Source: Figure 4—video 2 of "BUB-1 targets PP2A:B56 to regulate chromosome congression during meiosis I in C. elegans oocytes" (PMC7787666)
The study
The authors film meiosis I in dissected, fertilised C. elegans oocytes to study the phosphatase PP2A and what determines where it goes. PPTR-2 is one of two worm B56 regulatory subunits of PP2A. BUB-1 is a kinase containing a short sequence that fits the LxxIxE consensus, a type of motif known in other proteins to bind B56 subunits.

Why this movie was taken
It compares wild type (top row) with an oocyte whose endogenous BUB-1 carries two substitutions in that sequence, L282A and V285A (bottom row). Columns, left to right: PPTR-2::GFP (endogenous tag, grey), mCherry::histone marking chromosomes (grey), and merge (GFP green, histone magenta). Both rows are labelled with the same intensity scaling; the GFP is despeckled. Spinning-disk confocal, maximum-intensity projections. The printed clock runs from -180 to 180 s; time 0 is metaphase I, the frame before chromosome separation was detected. Scale bar 10 µm.

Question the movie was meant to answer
Where is PPTR-2::GFP over time relative to the chromosomes, and does this differ between wild type and the BUB-1 mutant?

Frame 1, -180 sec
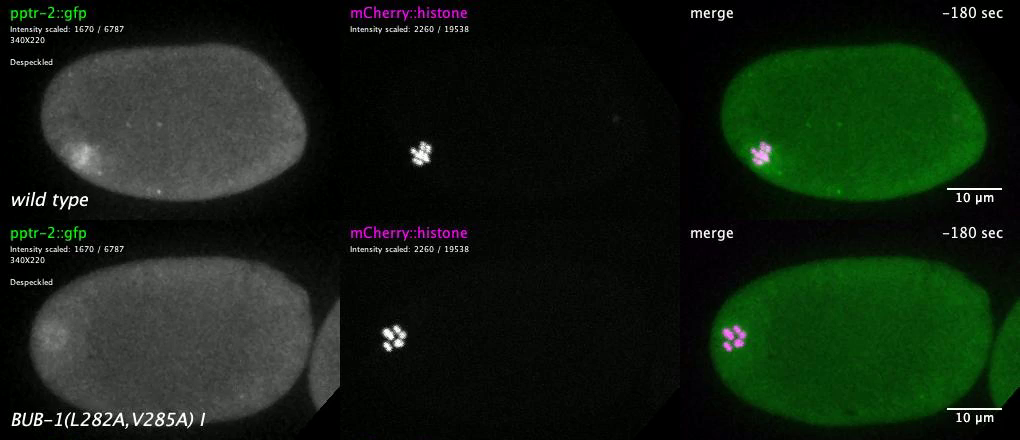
Each fertilised oocyte is working through meiosis I, which halves the chromosome set by separating homologous chromosomes and discarding one set in a polar body. Worm oocytes have six bivalents, each a pair of homologues held together by cohesion, on a small spindle built without centrosomes near the cortex. From other work, cup-shaped kinetochores cover the bivalent ends and a protein ring surrounds the middle; BUB-1 occupies both sites. PP2A opposes the meiotic kinases, and its B56 subunit helps determine where it acts. The mutation tests whether BUB-1's LxxIxE-like motif brings PPTR-2 to these chromosomes.

Three minutes before separation is first detected, both oocytes still hold compact, separately resolvable bivalents in a single cluster near one end of the cell, consistent with prometaphase. In wild type, PPTR-2 is spread through the cytoplasm but clearly enriched where the histone marks chromosomes, with patchy brighter signal inside a halo. In the mutant, PPTR-2 forms only a faint, diffuse haze around the bivalents, without distinct chromosome-shaped signal. That haze is probably a spindle-region pool that does not need the motif. Cytoplasmic PPTR-2 looks broadly similar under matched scaling, so mislocalisation is likelier than loss of the protein, though this is one oocyte of each genotype.

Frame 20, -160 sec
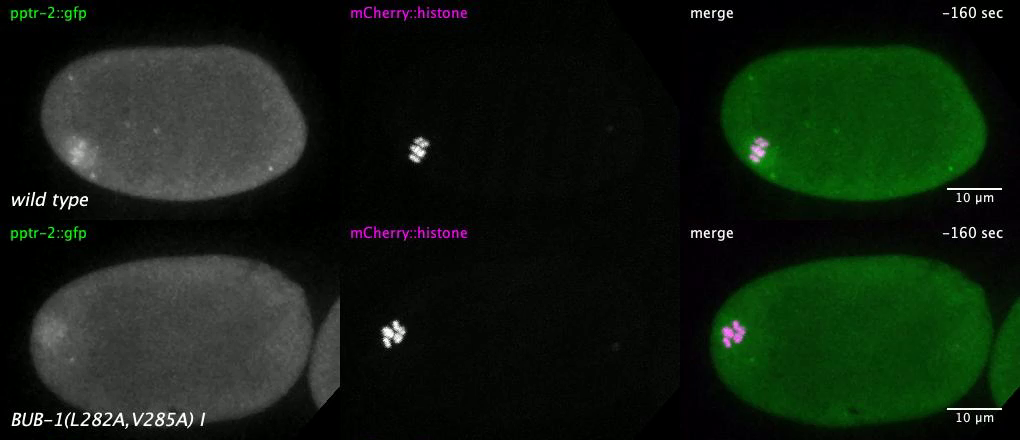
Both oocytes are still gathering their bivalents, and the wild-type set is further along: its cluster has narrowed into a short, elongated array, as expected when bivalents begin lining up across the spindle, and has moved about 0.9 µm. The mutant's bivalents have also shifted and closed up some of the gap between them, but remain a less ordered group. In other worm oocytes, motors that work through lateral microtubule contacts speed chromosome orientation and congression, and end-on attachments are needed for alignment [PMC10329006]; neither is labelled here. With one oocyte of each genotype and a projected view that depends on spindle tilt, the difference in order cannot yet be assigned to the mutation.

Wild-type PPTR-2 keeps its bright patches over the bivalents as they rearrange, which suggests that this pool is bound to chromosomes rather than merely filling the spindle region. In the mutant, PPTR-2 remains a diffuse haze that does not resolve into bivalent shapes, so the recruitment defect persists as the chromosomes move.

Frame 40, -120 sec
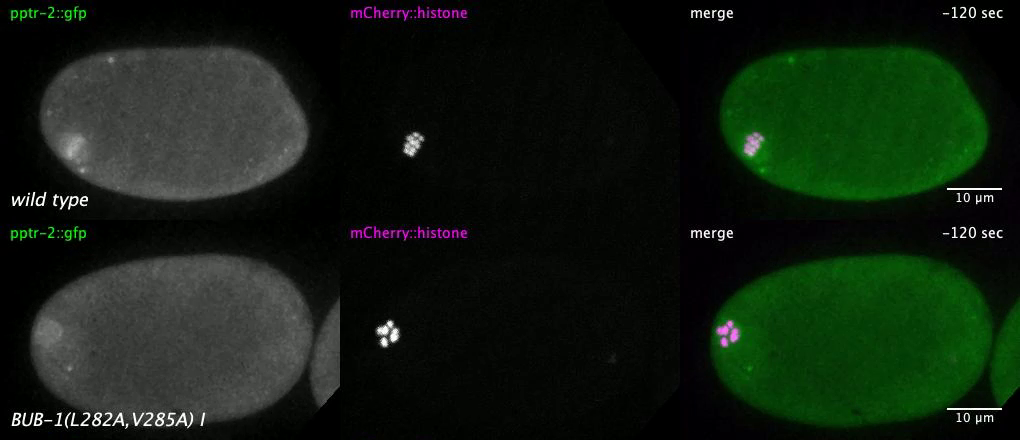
Both oocytes are still arranging their bivalents for metaphase, and the wild-type spindle has begun to travel. Its chromosomes slide about 1.3 µm along the cortex between -140 and -120 s, keeping the same depth of roughly 3.7 µm, while the cell outline stays still; the spindle is therefore being carried as a unit by a force not reported here. The wild-type set has also packed into a tight block with its lobes in roughly two parallel rows, as expected if bivalents are aligning side by side with their two homologues facing opposite poles. The mutant's bivalents have opened from a crowded group into a loose ring. That need not be a failure to align, because worm bivalents form a ring-like rosette when the spindle is viewed along its axis, so the two spindles may simply be tilted differently.

Wild-type PPTR-2 becomes more compact and moves with the chromosomes while staying brightest over them, strengthening the case for a chromosome-bound pool. In the mutant, the haze now has a clearer rounded edge enclosing the bivalents, yet still no bright bivalent shapes inside. This fits PPTR-2 filling the spindle region with little docking on chromosomes. No homologues have separated in either oocyte.

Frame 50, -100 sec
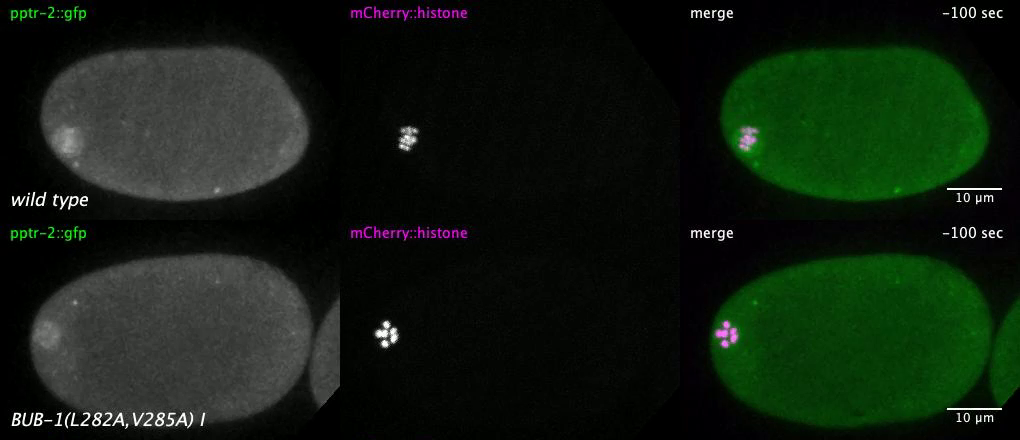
Both oocytes are settling their bivalents into metaphase order, seen from different angles. The wild-type set is now stacked in about three tiers, with lobes side by side within them, as expected for a plate seen from the side with paired homologues facing opposite poles. The array has turned slightly and slid a further 1.4 µm along the cortex toward the tip of the cell without coming closer to the membrane, so the whole spindle is still being repositioned.

The mutant now shows six separate bodies, one inside a ring of roughly five. This matches the rosette known for worm metaphase I viewed along the spindle axis, and so favours tilt over failed alignment as the reason it looked looser earlier.

Wild-type PPTR-2 travels with the chromosomes and remains concentrated over them, within a weaker halo. In the mutant it is still mainly a rounded haze at a lower level. Now that the bivalents are well spread, however, its faint mottling follows their shapes: PPTR-2 is about a tenth brighter over the bivalents than in the gaps between them. Some PPTR-2 therefore probably still reaches chromosomes when the motif is mutated, and the substitutions look like a strong reduction of docking rather than a complete loss.

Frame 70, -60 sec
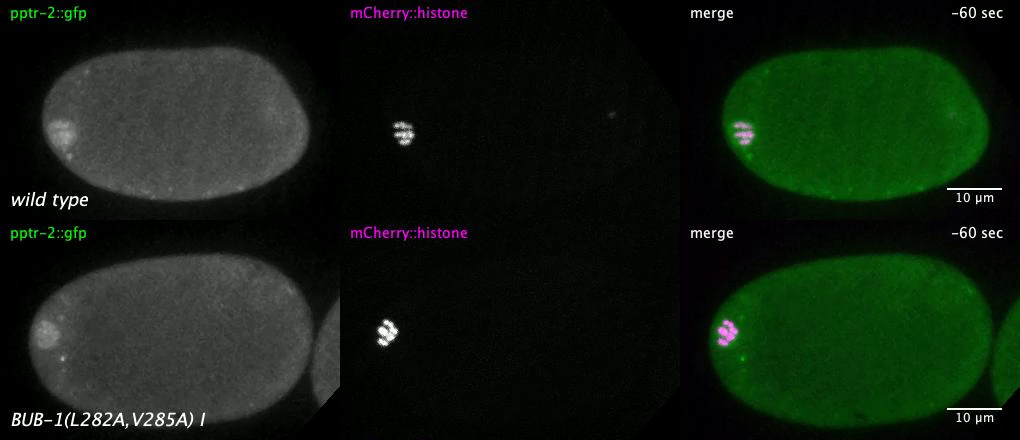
Both oocytes are finishing chromosome alignment, and neither has begun separating homologues. The wild-type spindle moves another 1.1 µm along the cortex by -80 s and then stops, ending a slide of nearly 4 µm over the past minute. Its three tiers sharpen by -80 s into three parallel bars that point toward the nearby end of the cell and persist to -60 s. Each bar is probably one or two overlapping bivalents lying along the spindle axis, so this spindle now seems to be seen nearly side-on, with one pole toward the cortex. Spindle microtubules, unlabelled here, probably bring the bivalents into this shared orientation.

The mutant rosette closes progressively, and by -60 s its bodies look longer and lean obliquely. A spindle tilting out of end-on view would produce this, though some of the tightening may be real compaction.

Wild-type PPTR-2 follows the bars more clearly than at any earlier time, as expected if it is docked on the bivalents. In the mutant, the weak bivalent-shaped mottling is still present at -80 s but is lost as the bodies crowd together by -60 s. Mutant PPTR-2 over the cluster has meanwhile risen by about a tenth since -100 s, while the wild-type level is flat, so PPTR-2 can still accumulate slowly around these chromosomes. The mutant bivalents nonetheless gather into an ordered group, so a full chromosomal pool does not appear essential for this much congression, at least in this oocyte.

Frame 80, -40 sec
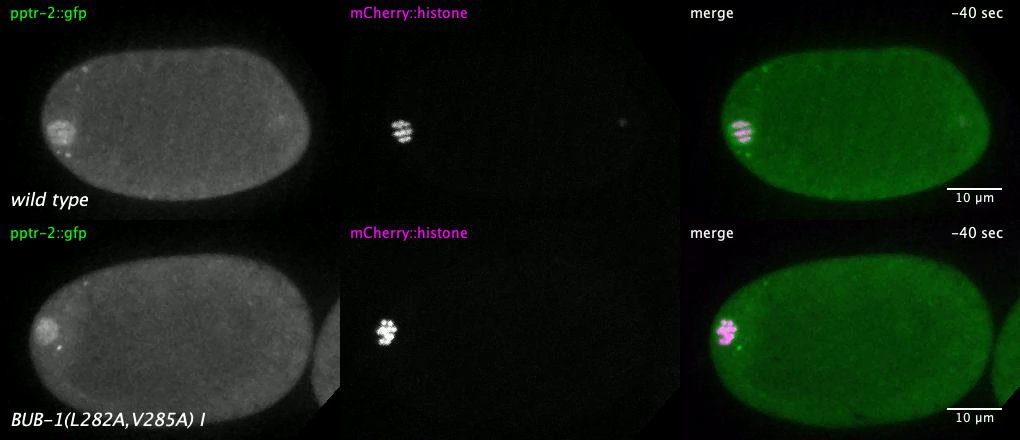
Both oocytes are holding at or near metaphase, with homologues still joined, as expected if cohesion has not yet been cleaved. The wild-type bivalents keep their three-barred, side-on arrangement after a shift of only about 0.5 µm, so the spindle appears nearly settled. The mutant's bivalents are still turning: the oblique, elongated bodies of -60 s now appear as a tight cluster of rounder lobes. Renewed spindle tilt could explain this, but so could individual bivalents moving, and overlap prevents a reliable count.

PPTR-2 over the chromosome cluster rises again in the mutant, by about a tenth, but only by a few percent in wild type, so the mutant level has nearly caught up. This gradual gain does not need an intact motif; tighter packing of the bivalents, which stacks more signal into the same projected area, could contribute. The two oocytes now differ less in amount than in pattern. Wild-type PPTR-2 remains patchy over the bars and extends as a halo around them, whereas the mutant pool is a smoother mass, somewhat brighter toward its middle, that does not outline individual bivalents.

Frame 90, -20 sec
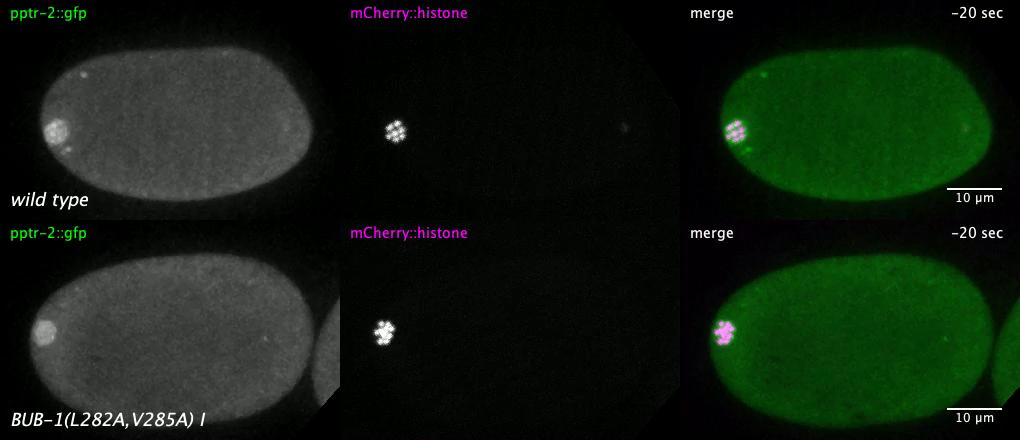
Both spindles are making late adjustments before anaphase, and the wild-type one changes most. Its bivalents move roughly 1 µm closer to the cortex, and the three bars give way to a rounded cluster of about seven or eight lobes, so my suggestion that this spindle was nearly settled was premature. In other worm oocytes, the spindle shortens and dynein rotates it against the cortex around anaphase onset, and a similar movement could be under way here. Tilt probably explains much of the new pattern, but more than six lobes suggests that some homologues are being resolved within bivalents. That is not evidence of separation. The mutant's lobes tighten with little displacement.

PPTR-2 becomes more compact and brighter at both spindles, by about 15% in wild type and somewhat less in the mutant, where the rise had already begun. The halo around the chromosomes weakens as this happens, so part of the gain may be PPTR-2 moving inward from the spindle region. Wild-type PPTR-2 remains patchy. In the mutant it forms a smoother, sharp-edged disc whose outline matches the chromosome cluster. With the bivalents this crowded, a smooth disc cannot distinguish weak binding along the chromosomes from a compact pool between them.

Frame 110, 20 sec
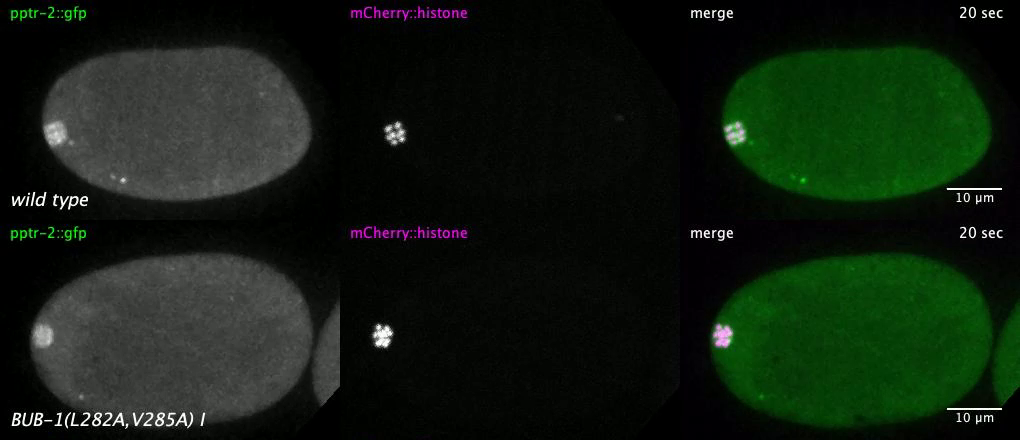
Both oocytes pass metaphase I at 0 s and enter the earliest anaphase, when separase is expected to cleave cohesion and release homologues. In wild type, the lobes line up again into three bars at 0 s, so the looser pattern at -20 s was mostly tilt. By 20 s the bars have broken into separate lobes with wider gaps, consistent with homologues beginning to part, although two distinct sets are not yet visible. The mutant's cluster also opens slightly, but overlap hides any separating pairs.

Wild-type PPTR-2 lies over the bars in bright patches at 0 s, but by 20 s it forms a blockier lattice that is as bright between the lobes as on them. Part of it may be staying in the region between homologues as they separate. In the mutant, PPTR-2 is a smooth disc at 0 s and slightly more uneven by 20 s, at a level only modestly below wild type. Much of the early shortfall has therefore been made up by anaphase onset, by a route that does not need the intact motif or by simple spindle compaction.

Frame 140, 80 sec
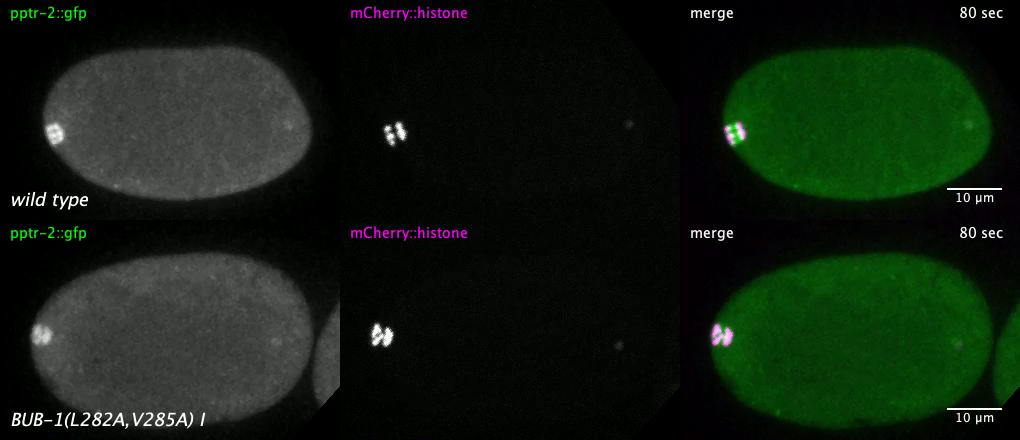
Both oocytes are now in anaphase I, separating homologues into two sets, one facing the cortex and one the cytoplasm. In wild type, two sets are recognisable by 40-60 s and form neat parallel rows by 80 s, roughly 2 µm apart. The mutant resolves two sets a little more slowly, and they still look skewed and partly joined at 80 s. Tilt could explain this as well as uneven separation. Either way, mutating the motif does not prevent homologue release here.

The two oocytes now place PPTR-2 differently. In wild type it fills the gap across the full width of the sets and is at least as bright there as on the chromosomes, confirming the between-homologue pool suggested at 20 s. In worm oocytes, this zone holds ring-derived proteins and microtubules that help drive the sets apart. In the mutant, PPTR-2 rises on the chromosomes themselves: from 40 s its patches trace the two sets, and in the gap it is strongest where chromatin still joins them. Its excess over cytoplasm is roughly three-quarters of wild type. The motif thus appears to matter most for the broad pool between homologues, while PPTR-2 can still gather on anaphase chromosomes without it intact.

A faint histone spot near the opposite end of each oocyte, probably sperm chromatin, carries PPTR-2 enrichment that is clear in wild type and slight in the mutant.

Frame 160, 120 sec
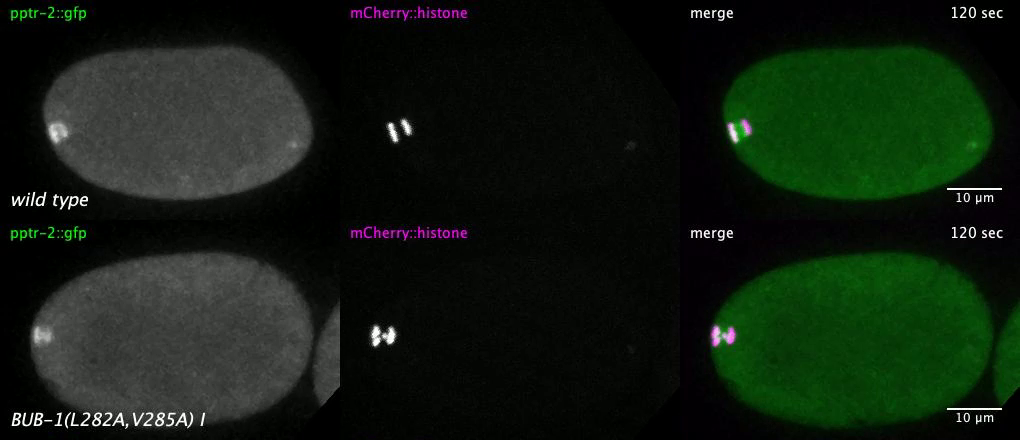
Both oocytes are continuing anaphase I, but the mutant now appears to have chromatin left behind. In wild type, the homologue sets look lobed and briefly crowded at 100 s, then form two clean parallel bars about 2.6 µm apart by 120 s. The mutant's main sets reach a similar distance, but a small histone body sits between them at 100 and 120 s. It could be a lagging chromosome or a bridge of incompletely resolved homologues, so tilt alone no longer explains the joined look at 80 s. Impaired PP2A recruitment may contribute, but one oocyte cannot show that.

PPTR-2 has begun to leave both spindles, its total excess falling by about a quarter in wild type and slightly more in the mutant between 80 and 120 s. Wild-type PPTR-2 still spans the gap across its full width, but by 120 s the gap is no longer brighter than the sets. It overlaps the cortical set more than the inner one; movement between channel exposures could exaggerate this asymmetry. In the mutant, dimmer PPTR-2 forms two patches on the sets joined by a narrower central link. That link coincides with the trailing chromatin, so it is probably PPTR-2 associated with this body rather than a smaller version of the broad wild-type pool.

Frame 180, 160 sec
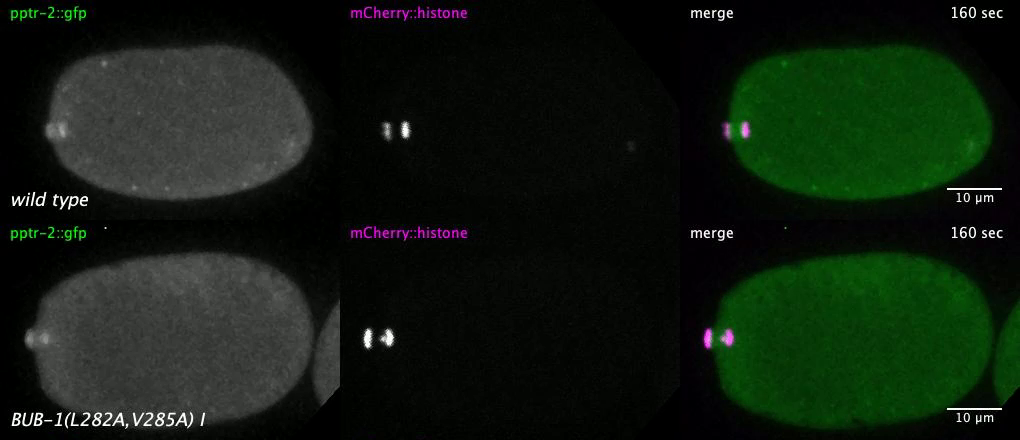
Both oocytes are now in late anaphase I and have begun pushing the cortical homologue set out toward a first polar body. By 160 s that set protrudes past the oocyte's edge, while the inner set stays inside. Separation reaches about 3.3 µm in wild type and 3.7 µm in the mutant. An actomyosin ring, unlabelled here, normally drives this extrusion; no closure is visible yet.

The mutant's trailing chromatin still lies between the sets at 140 s and by 160 s is a bump on the inner set. This favours a lagging chromosome over a persistent bridge, though whether it has joined the correct set is unknown.

Wild-type PPTR-2 dims across the gap and resolves by 140 s into two bands along the facing sides of the sets, which fade by 160 s, so PP2A is probably leaving the midzone as separation finishes. The outer chromosomes also dim, so some loss there may be the bud moving out of the imaged planes. The cortical bias at 120 s does not persist, so it was probably motion between exposures. In the mutant, PPTR-2 is brightest on the trailing chromatin at 140 s and fades to two faint patches by 160 s. Its total is now close to wild type, so the genotypes differ mainly earlier, in prometaphase and early anaphase.

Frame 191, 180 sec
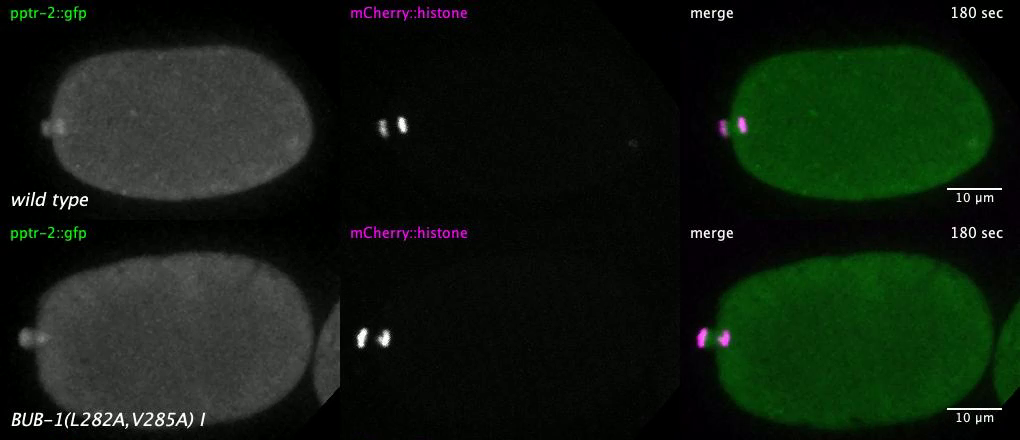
Both oocytes are pushing the cortical homologue set further into a bud, the forming first polar body, while keeping the inner set at the base. The outer set advances by about 0.9 µm in wild type and 1 µm in the mutant and the inner set follows by about 0.6 µm in each, so the gap widens only by 0.3-0.5 µm: most of the outward movement is now extrusion rather than segregation. Each bud still appears joined to the oocyte, with no completed cut visible. The mutant's trailing chromatin remains a bump on the inner set, probably retained in the oocyte.

Wild-type PPTR-2 becomes a still dimmer, blurred signal, supporting PP2A release as anaphase ends. In the mutant it likewise fades into the bud, leaving a weak patch near the inner set; some bud signal may simply be enclosed cytoplasm. The genotypes thus converge. Across these two oocytes, BUB-1's motif is needed for the strong early chromosomal PPTR-2 and for the broad early-anaphase pool between homologues, but not for the slower accumulation around metaphase chromosomes, separating most chromatin or starting extrusion.

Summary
Each oocyte aligns paired homologues on a small acentrosomal spindle, separates them, and pushes one set towards a polar body. PP2A-B56 opposes meiotic kinases where it is docked; BUB-1's motif was tested as a docking site.

From -180 to -20 s, both oocytes gathered and reoriented their bivalents. The wild-type spindle slid nearly 5 µm along the cortex by -80 s, then moved about 1 µm closer to it before anaphase; the mutant's approached the cortex gradually. Wild-type PPTR-2 travelled with the chromosomes as bright patches. In the mutant it began as a haze with about half the wild-type excess over cytoplasm, rose from about -80 s, and formed a smooth disc matching the chromosome cluster by -20 s. Homologues began parting after 0 s and formed two sets by 80 s. Wild-type PPTR-2 then filled the gap between sets, whereas mutant PPTR-2 lay on the sets and on the chromatin joining them. PPTR-2 declined in both from about 100 s; the wild-type pool resolved into two bands at 140 s and had largely faded by 180 s, when the outer set of both oocytes lay in a bud. The mutant segregated most chromatin and began extrusion, although chromatin trailed between its sets at 100-140 s. No completed polar-body cut was seen.

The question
Yes, localisation differs. Wild-type PPTR-2 is concentrated over the bivalents from -180 s through metaphase, then occupies the space between homologue sets in early anaphase, clearest at 80 s. In the mutant, PPTR-2 at the spindle is weaker and diffuse at first, with only a faint match to bivalents at -100 and -80 s. By -40 s its level nearly reaches wild type, so the later difference is mainly one of pattern: from 40 to 100 s it traces the chromosomes and does not form the broad pool between them. The genotypes converge by 180 s. The movie has one oocyte of each genotype, but a second mutant oocyte in another movie of the study also has reduced PPTR-2 that sits on the anaphase sets, while its wild-type partner is brightest between them. Projection and spindle tilt prevent precise assignment to kinetochore or mid-bivalent sites. The movie supports strong but incomplete dependence on the motif and cannot prove direct binding.

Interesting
1. The mutant keeps a pool that grows before anaphase and then gathers on chromosomes. In another movie of the same study, a bub-1(RNAi) oocyte shows almost no PPTR-2 at the spindle at any stage, so the remaining pool probably still depends on BUB-1, through residual motif binding, a second contact or a BUB-1-dependent partner. I am confident of the pool, less of its route; passive concentration may contribute. Test PPTR-2 mutated in its LxxIxE-binding pocket, inert GFP, and the mutant with BUB-1 depleted.

2. Mutant chromatin trails between the sets at 100-140 s, then reaches the inner set, carrying PPTR-2 with it. Reduced local PP2A could impair attachment or homologue release. Confidence that this reflects the mutation is low: three other oocytes with the same substitutions, in movies of the same study, separated without an obvious persistent laggard. Score lagging in many oocytes, mark individual chromosomes, and test rescue by tethering PP2A to BUB-1.

3. PPTR-2 is enriched at the distant histone spot, probably sperm chromatin: about 30% above nearby cytoplasm at 80 s in wild type and less, about 15%, in the mutant. It could act there, or accumulate in surrounding cytoplasm. Confidence is good for wild-type enrichment, low for the mutant and for function. Label sperm DNA, image at higher resolution, and examine chromatin after PPTR-2 depletion.

